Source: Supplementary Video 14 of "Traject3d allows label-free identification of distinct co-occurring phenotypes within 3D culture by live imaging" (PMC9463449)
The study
Single cells of the human prostate cancer line PC3 and its derived sublines are plated on a thin Matrigel layer in medium with 2% Matrigel, and imaged by phase contrast (10x) every hour for about four days. Software segments and tracks objects, assigns each one at each time to a lettered state (A-P) from size, outline shape and movement, and groups objects by their state sequences into numbered trajectories.

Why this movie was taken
It is one of a set of animations, one per trajectory. Left: letter stacks, height giving the proportion of objects in each state per 12 h interval. Second: map of state outlines arranged by PCA; grey lines and circles show transitions between states and staying in a state. Third: phase-contrast images of a computer-selected representative object, with a software-drawn outline coloured by state. Right: area (red), displacement (green) and distance travelled (blue). No fluorescent marker. The clock runs from 1 to 96 h. No scale bar; the subline and treatment of this object are not stated.

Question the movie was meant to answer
How do the object's shape, size, position and assigned state change over time, if at all?

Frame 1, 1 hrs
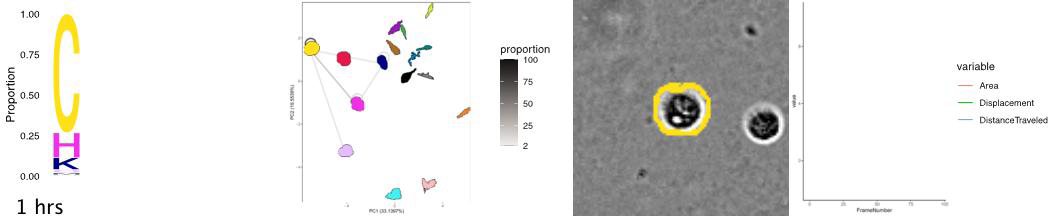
The system is a PC3 prostate cancer cell resting on a thin layer of Matrigel, a laminin- and collagen IV-rich basement membrane gel, with more Matrigel diluted in the medium. Integrins bind these ligands and link them to cortical actomyosin. In other work on PC3 cultures, the balance between cortical tension, cell-cell adhesion and protrusion decides whether a founder cell divides into a compact, rounded multicellular mass, or spreads, elongates and invades. The experiment follows objects hourly for four days to see which shape and movement states they pass through, and whether they stay in one or switch.

At 1 h the tracked cell is still rounded, with no visible protrusions. Its dark, granular body and bright phase halo fit a thick cell held spherical by cortical tension, probably because adhesions to the matrix are only beginning to form after plating. A neighbour, separated by about a cell's width of gel, looks the same, so the two are not in contact. The software assigns this cell to state C, a compact, round outline that also accounts for nearly three quarters of objects in this trajectory during the first interval; H and K make up most of the rest. The growth and movement traces are still empty, so proliferation, death and migration cannot yet be judged.

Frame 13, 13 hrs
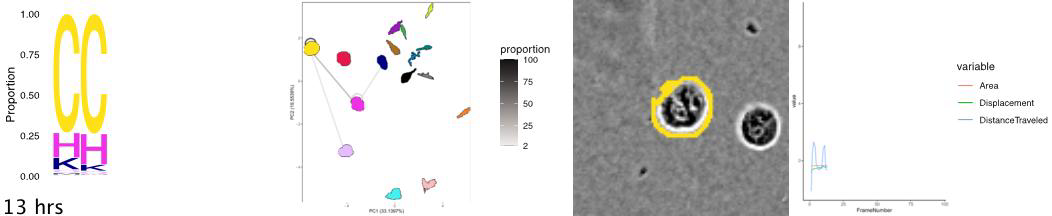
The tracked object remains compact, but has probably gone from one cell to two by dividing without its daughters separating. At 1-3 h its body is a single disc; at 4 h it is briefly pinched into two lobes with a bright cleft between them, each probably a daughter cell. The cleft blurs at 5-6 h and then returns at 7 h, lying at a different angle in nearly every view to 12 h. The pair therefore probably turns or rolls within its matrix, although a focus change in so thick an object could hide or shift the cleft. No mitotic figure or furrow ingression is resolved, so division is inferred.

Cell-cell adhesion and cortical tension probably hold the lobes together, which is why the software calls this C throughout, apart from a single hour as H at 8 h, when the pair lies wide. Neither object sends out protrusions, and the neighbour stays round and separate. Both bodies cover about a fifth more area than at 1 h, a first sign of growth. The plotted distance spikes near 3 and 10 h recur at the same hours in other trajectories of the study, so they do not report movement of this cell. Across the trajectory, C remains dominant in the second interval.

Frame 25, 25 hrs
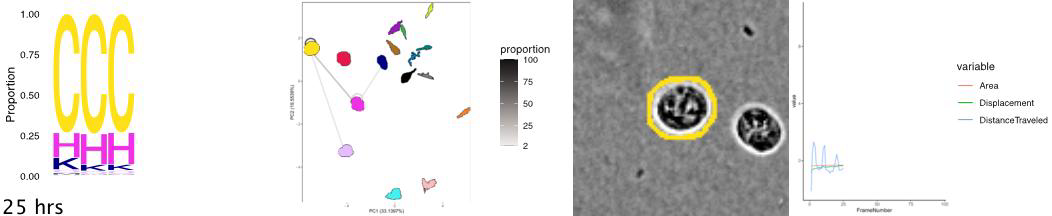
The tracked object stays a compact round body while its interior keeps rearranging and its mass grows. By 17 h its uneven margin has smoothed into a continuous rim, as expected if cortical tension and cell-cell adhesion pull the contents into the smallest surface. Inside, bright lines change pattern between views, forked at 17 h and again different at 25 h. This fits cells shifting or turning against each other, though vesicles and focus changes in so thick a body could look similar. The two lobes reported earlier are therefore not a stable count; there may be two cells or more, and no new division is resolved.

A small ring with a dark centre comes and goes, clear at 19, 21, 23 and 24 h in slightly different places, but not at 20, 22 or 25 h. It could be a vacuole or a cell seen end-on, and nothing here identifies it as a lumen. The tracked body covers about 40% more area than at 13 h and the neighbour about 30% more, while both keep their places relative to debris, so both enlarge without migrating. The neighbour loses its even roundness by 23-25 h but remains separate. C still dominates the third interval.

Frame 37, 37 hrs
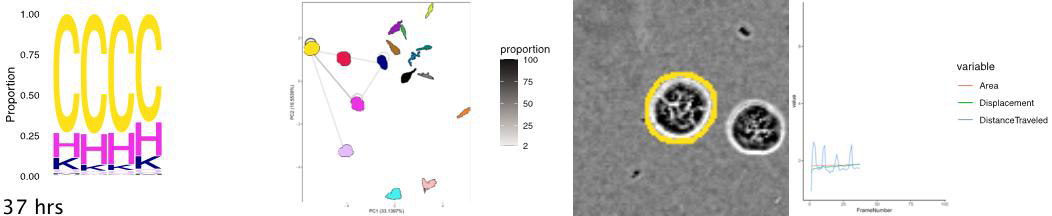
The tracked object is now most likely a cluster of more than two cells, still held in one round body. At 33 h a sharp off-centre cleft crosses it from margin to margin, separating a small lobe from a larger one, and by 37 h branching lines reach the rim and mark out about three lobes. These look like cell-cell borders, but they vanish or curve at 29, 31 and 35 h, probably because cells slide or turn past each other, or because focus changes. No division is resolved, so the count stays uncertain.

The outer rim stays mostly smooth, and the body covers about a sixth more area than at 25 h. Adhesion and cortical tension probably round up added cell mass instead of letting it spread, and its place relative to debris hardly changes. The neighbour grows by a similar fraction and also looks multicellular: a deep notch and cleft divide it into two unequal lobes at 28 h, a notch recurs at 31 and 35 h, and it is rounder again by 37 h, without contact.

Across the trajectory, C falls to about two thirds as H and K gain, so some objects are leaving the compact state, although this one remains in C.

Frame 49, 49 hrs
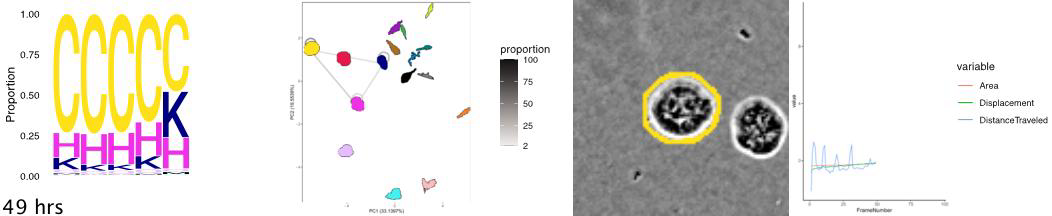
The tracked cluster keeps its single compact body while slowly enlarging, probably because its cells grow or divide within an outline still held in by adhesion and cortical tension. It covers about a tenth more area than at 37 h. Bright clefts inside are rearranged from view to view, with three lobes at 40 h, a ray-like pattern at 45 h and a branching mesh by 49 h. This still fits cells moving against each other, though focus changes prevent a cell count. At 48 h a shallow bulge beside a notch breaks the rim, and the rim is smooth again at 49 h.

The neighbour deforms far more. It broadens at 43 h and is pinched into two unequal lobes at 44 h, then rounds up again by 45-47 h. Cells or cell groups within it probably swing apart and are pulled back by adhesion and tension, although a division within it cannot be excluded. It remains separate.

The trajectory as a whole changes more: in the fifth interval C drops to about half and K rises about fourfold to over a quarter, while H holds near a fifth. K's outline lies nearer the elongated states on the shape map, so some clusters are probably becoming larger or less regular, but K alone does not show invasion. This object has not joined them.

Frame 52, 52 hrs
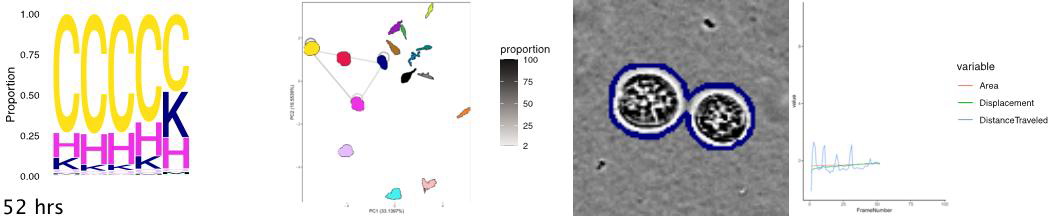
The tracked cluster and its neighbour are now outlined as one object, and that object switches from C to K. The two bodies have barely shifted relative to fixed debris, so neither has crawled to the other. The gap between their halos is about a third narrower than an hour or two before, and both interiors sharpen in this one frame, so a focus change acting on two slowly enlarging bodies probably lets the outline bridge them. Each keeps its own round contour and bright halo, with only a thin grey neck between them. True adhesion is therefore unproven.

Just before this, the tracked cluster's margin bulged and became notched at 50-51 h, then was smooth by 52 h. This was probably a surface cell shifting or blebbing before cortical tension restored the rim, though focus change could contribute.

My earlier reading of K as clusters growing or losing regularity needs widening: here it marks two compact clusters joined in one outline, with no invasive protrusion. The outlined area jumps by about three quarters in this hour, yet the plotted area trace does not move. That trace must therefore describe the trajectory's objects pooled or smoothed, not the growth of this one.

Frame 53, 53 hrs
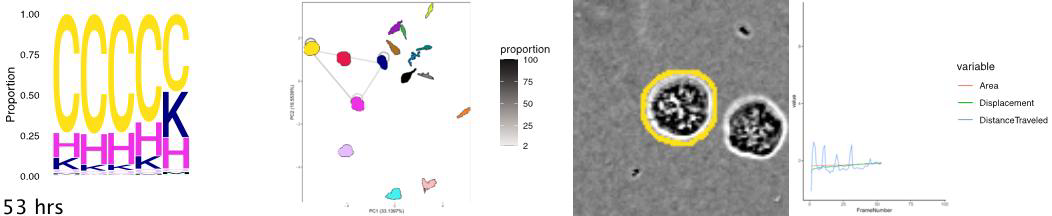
The two clusters are again scored as separate bodies after only an hour, so they had not fused into one stable mass. Plain gel now lies between their halos, and the tracked cluster returns from K to C. Their centres are about as far apart as before, and neither cluster shows a trailing tether, stretched neck or flattened contact face. Active separation by migration is therefore unlikely. Each cluster probably kept its own tension-rounded surface while slow growth brought the margins close enough for a small change in shape, focus or halo to bridge the gap in the outline. The 52 h switch to K was probably such a brief optical or segmentation join, although fleeting contact cannot be excluded.

Inside the tracked cluster, the sharp cleft near its lower margin is gone and the bright pattern has changed again, consistent with cell rearrangement or refocusing. No division or invasive protrusion is visible.

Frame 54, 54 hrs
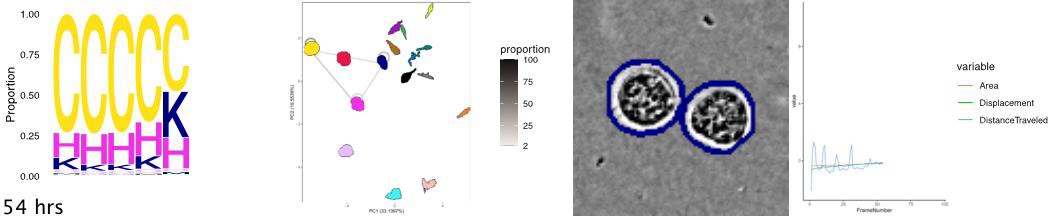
The two clusters are again scored as one K object, but they have not fused. Both bodies keep their positions relative to fixed debris, so neither has migrated to close the gap; the view has simply recentred on the pair. What changes is the tracked cluster's surface: a thin crescent with a doubled edge now lies along the side nearest the neighbour, and a small bright bulge points toward it. This is probably a bleb or a surface cell pushing out locally, though a focus shift could also double the rim.

The halos are closer than at 53 h but remain distinct, with no flattened contact face or shared cells. The repeated C-to-K switching therefore reflects two compact clusters sitting at the threshold of being counted together, and the rim change means small surface movements may contribute, rather than segmentation alone. Adhesion remains unproven. The bright interior pattern shifts again, without a resolvable division.

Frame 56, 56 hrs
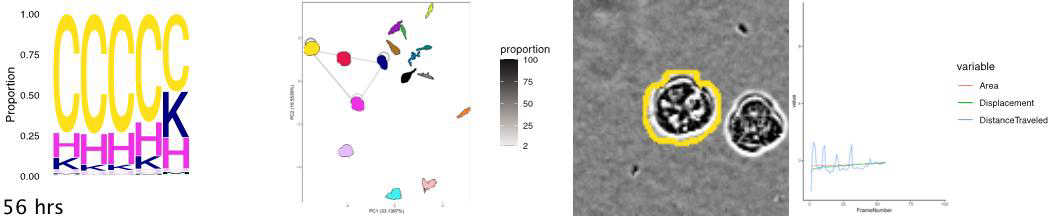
Both clusters now show lobed surfaces, suggesting that individual cells at their margins are bulging or rearranging while the bodies stay where they are. In the tracked cluster, the small bulge facing the neighbour is gone by 55 h, while the pale crescent along its upper rim persists. By 56 h a cap with a doubled edge rises from the top, set off by a sharp notch. This is probably a surface cell rounding outward or a broad bleb, with cortical tension locally outcompeting adhesion; a focus shift could exaggerate the edge. The neighbour is notched at 55 h and clearly divided into lobes by 56 h, supporting a multicellular make-up, though neither division nor cell number is resolved.

The pair remains K at 55 h, then separates as the tracked cluster returns to C with gel visible between the halos. Their positions relative to debris barely change and no tether appears, so this again looks like a threshold between two unfused clusters. C evidently tolerates a modest surface bulge, and nothing here resembles an invasive protrusion.

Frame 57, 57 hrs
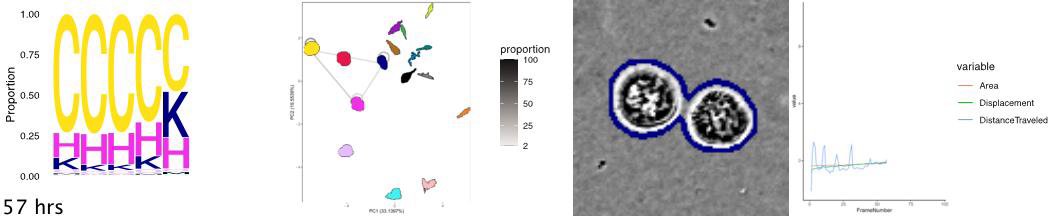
Both clusters have largely rounded up again, and they are scored together as K without having fused or moved. The tracked cluster's cap and notch are gone after one hour, and the neighbour's lobes have disappeared too. In other cells a bleb retracts within 1-2 min as a new actomyosin cortex contracts beneath its membrane (PMC4632591), so an hour is ample; a bulging surface cell could equally be drawn back in by adhesion. Both bodies changed in the same hour, so a shift of focus may also contribute. The tracked cluster's surface is not entirely plain, since a doubled edge runs within its lower rim.

Only a faint grey strip joins the two halos. The facing sides stay convex, with no flattened contact, and the spacing between the clusters and relative to debris is essentially unchanged. The facing halos probably bridge the narrow gap for the outline, so adhesion remains unproven. Neither cluster sends out an invasive protrusion.

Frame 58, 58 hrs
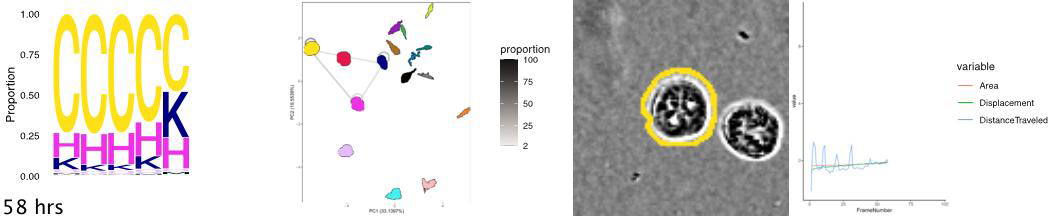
The clusters are scored apart again, and the tracked one returns to C while its surface keeps reshaping locally. A strip of gel now separates their halos, yet their spacing and positions relative to debris are essentially unchanged, so neither has crawled away. With no tether or flattened face left behind, the 57 h K state was probably another bridged outline rather than adhesion.

The tracked cluster now carries a thin, double-edged crescent on the side away from its neighbour, ending at a small notch, while the neighbour shows one on its facing side. The tracked cluster's doubled edge lay along its lower rim an hour earlier. A uniform focus shift would not easily relocate this crescent, which favours short-lived blebs or surface cells shifting, although hourly frames cannot show whether one structure moved around the rim. Bright patches and lines inside have changed again, but no division or invasive protrusion is resolved.

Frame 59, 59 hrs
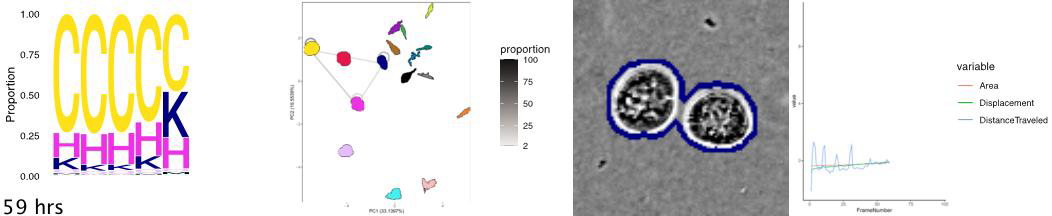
The two clusters still sit side by side as separate compact bodies, and the return to K records their outlines meeting rather than the clusters joining. Their spacing, and their positions relative to debris, match 58 h, so neither has crawled toward the other. Both facing margins stay convex, and a thin grey strip still separates the bright rims, with no flattened contact face. The gap between the facing halos is again narrower than when the pair was scored apart an hour ago, so a small change in surface shape or focus is enough to tip the outline; adhesion remains unproven.

The neighbour's doubled edge on its facing side is gone, leaving a smoother rim. A bleb could easily retract within an hour as actomyosin reassembles beneath the membrane, but a focal change could also hide it. In the tracked cluster, a short bright line now runs inward from the facing rim, possibly a border between surface cells. No division or invasive protrusion is resolved.

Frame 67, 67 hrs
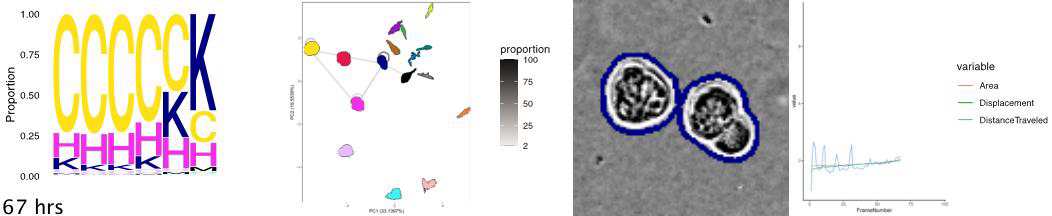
The pair has settled into K, but as two neighbouring clusters whose slowly growing margins now nearly meet, not as one fused mass. After the flicker of 52-59 h, K is the call at every hour from 60 h through 67 h. The gap brightens as the halos overlap from 61 h, yet each body keeps a convex rim, and at 67 h the facing halos draw apart again, so adhesion is still unproven. The joint outline encloses about a tenth more area than at 59 h while both bodies stay in place, favouring slow growth over migration.

Surfaces keep bulging: at 60 h the tracked cluster carries a double-edged cap and its neighbour a ragged edge. The neighbour is smooth and round at 66 h, but by 67 h a small, dark, granular lobe with its own rim sits on its far side, behind a notch. Its total area does not rise, so the lobe is probably surface cell material pushed out of the body, not an arrival; a fresh bleb would usually look clearer. No division is resolved. The tracked cluster becomes slightly angular, with branching internal lines that may be cell borders.

Across the trajectory, K now dominates at about 60%, while C falls to roughly a fifth. If this pair is typical, crowding together may drive much of that shift, rather than invasion.

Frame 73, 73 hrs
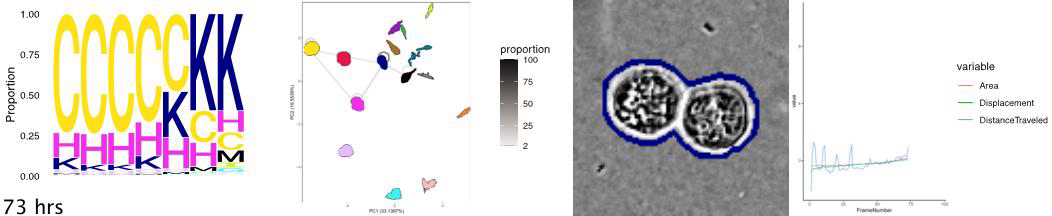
The neighbouring cluster draws its side lobe back in and rounds up again, as expected if adhesion and cortical tension pull a bulging surface cell into the body. The notch fades by 68 h, leaving an oval still crossed by a bright cleft; it becomes blunter at 69 h and nearly round by 70 h. This staged return over a few hours makes a focus change alone less likely, and is far slower than bleb retraction in other cells, which takes 1-2 min (PMC4632591). A surface cell fits better, though no cell border was followed throughout. The tracked cluster makes its own small bulge at 71 h.

From 69-70 h the two separate halos merge into one broad bright border between the rounded clusters, which stay K. Growing bodies held in place probably press their margins together, but two distinct interiors remain, so they have not merged and adhesion is unproven. The area enclosed by the joint outline is only slightly larger than at 67 h, and no invasive protrusion appears.

In the newest interval K holds near 60% while C shrinks to about a tenth and M gains. M's outline lies close to K's on the shape map, so some objects are probably becoming modestly less compact.

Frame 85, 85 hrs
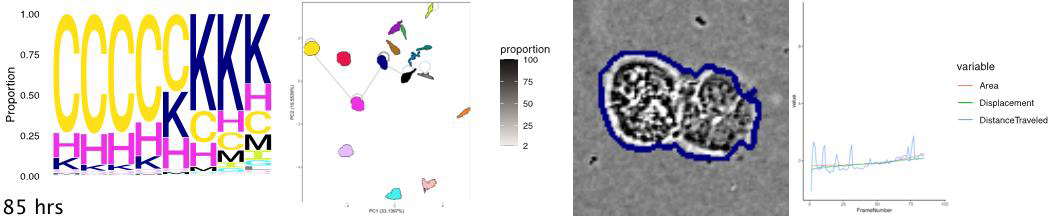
The neighbouring cluster begins to loosen and send out protrusions, while the tracked cluster stays mostly rounded. By 77 h the neighbour's far side turns angular. At 79 h a thin process reaches well into the gel and is gone by 80 h; another, or the same one re-extended, appears at 83 h and is lost by 84 h. The neighbour's interior also looks greyer and its outer halo fainter, as expected if its cells thin and spread, and from 83 h bright borders mark out several cell-sized profiles, good evidence that it is multicellular. Probably integrin adhesion and actin-driven protrusion are locally overcoming cortical tension, although no escaping cell is visible, so invasion is not established.

The facing margins flatten along a shared boundary by 77-81 h, the strongest sign yet of real contact. The boundary is less clear at 84-85 h, but mixing of cells is unresolved. In the tracked cluster, three distinct lobes appear briefly at 83 h, probably rearranging cells.

The pair stays K despite the ragged edge, and its outline encloses about a fifth more area than at 73 h. Across the trajectory, K falls to just over 40% as the remaining states diversify.

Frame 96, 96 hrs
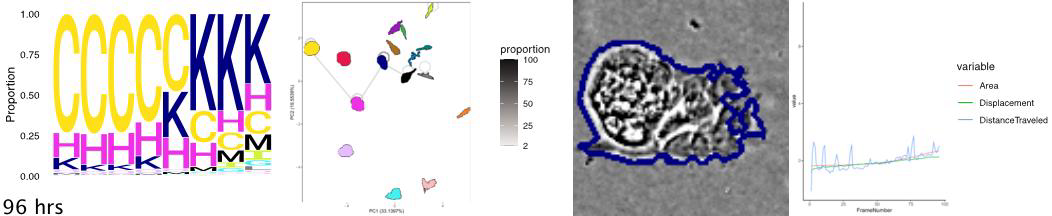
The neighbouring cluster gives up its compact form and spreads, while the tracked cluster largely holds its dome. A pointed process reaches into the gel from the neighbour's far side at 87 h, is blunter by 89 h and is withdrawn by 90 h; another reaches out at 95 h. Bright borders divide the neighbour into rounded cells at 88-90 h and a polygonal mosaic at 91 h. Its far edge then turns ragged and pale, as expected if cells flatten on the matrix through integrin adhesion and actin-driven protrusion. The faint edge probably exaggerates the outline's deep indentations.

The boundary between the clusters is straight and sharp at 86-87 and 89 h, but at 88 h the tracked dome itself resolves into several rounded lobes, with similar large lobes at 92 and 94-95 h. These are probably its constituent cells or cell groups shifting within it. By 90 h a flat profile continuous with the neighbour lies at the junction, and by 93 h a thin layer runs along the tracked cluster's lower rim to a pointed tip, still present at 96 h. Neighbour cells are probably creeping around or beneath the dome, though its own basal cells could be spreading. Contact now looks likely, but full mixing does not.

The outline encloses over a quarter more area than at 85 h, yet the pair ends in K, so this state can hide substantial local spreading. No cell visibly detaches, leaving invasion unproven.

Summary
PC3 cells on Matrigel balance cortical tension and cell-cell adhesion, which keep them compact, against integrin adhesion and protrusion, which spread them. At 1 h the tracked cell and its neighbour are separate, round and similar in size. The tracked one is briefly two-lobed at 4 h, and by 49 h each has roughly doubled its projected area in place, probably as a clonal cluster, although no division was resolved. Surfaces are not static: the neighbour is pinched into two lobes at 28 and 44 h, then rounds up. From 52 to 59 h the narrow gap between the clusters is repeatedly bridged and reopened in the outline while both stay put. From 59 h they are always scored together. A shared bright border from 69-70 h and flattened facing margins at 77-81 h suggest real contact, but the clusters do not visibly merge. The neighbour extends thin processes from 79 h, shows separate cells from 83 h, and spreads raggedly by 96 h, probably as protrusion and matrix adhesion overcome its tension. The tracked cluster keeps its dome. No cell visibly escapes, so invasion is unproven.

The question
Largely answered for this object. It is compact and in C through 51 h, apart from one hour in H (8 h). It then alternates between K (52, 54-55, 57, 59 h) and C (53, 56, 58 h) because the outline holds two clusters or one, and stays K to 96 h, ending irregular and partly spread. Both bodies stay within about a quarter of their starting diameter of their first position relative to debris through 73 h, so position is nearly constant.

The tracked body's area grows about 2.2-fold by 49 h and threefold by 73 h. The outlined area jumps by about three quarters at 52 h, when the neighbour is included. The plotted area shows no such jump, and the distance spikes recur at the same hours in other trajectories, so the traces are pooled or smoothed and do not report this object.

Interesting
First, adjacent clusters diverge: the neighbour spreads while the tracked one stays domed (79-96 h). They may differ in matrix contact, contractility or heritable cell state. In other work, round PC-3 spheroids switch spontaneously to an invasive form, usually after 10-13 days and depending on cell density (PMC2862707). The divergence is clear, its cause unknown. Confocal imaging with integrin and phospho-myosin staining, plus subcloning each cluster, would help.

Second, the neighbour's dark side lobe emerges at 67 h without adding to its area and is drawn back by 70 h, suggesting that adhesion and tension can recapture a bulging surface cell. Confidence is moderate, because no cell border was followed. PC3 cells lack alpha-catenin and depend on N-cadherin for collective migration in Matrigel (PMC3554680), so N-cadherin is a candidate for this hold. Membrane and nuclear reporters imaged every few minutes would distinguish a cell from a bleb; inhibiting myosin or N-cadherin would test the mechanism.

Third, clusters remain distinct long after their outlines join, and the neighbour's first processes extend away from the contact, while a later thin layer runs along the tracked cluster's rim (93-96 h). Boundaries may resist mixing, or contact may bias protrusion outward. Confidence is low with one pair. Differently labelled clones, paired at set distances and compared with isolated clusters, would test both ideas.

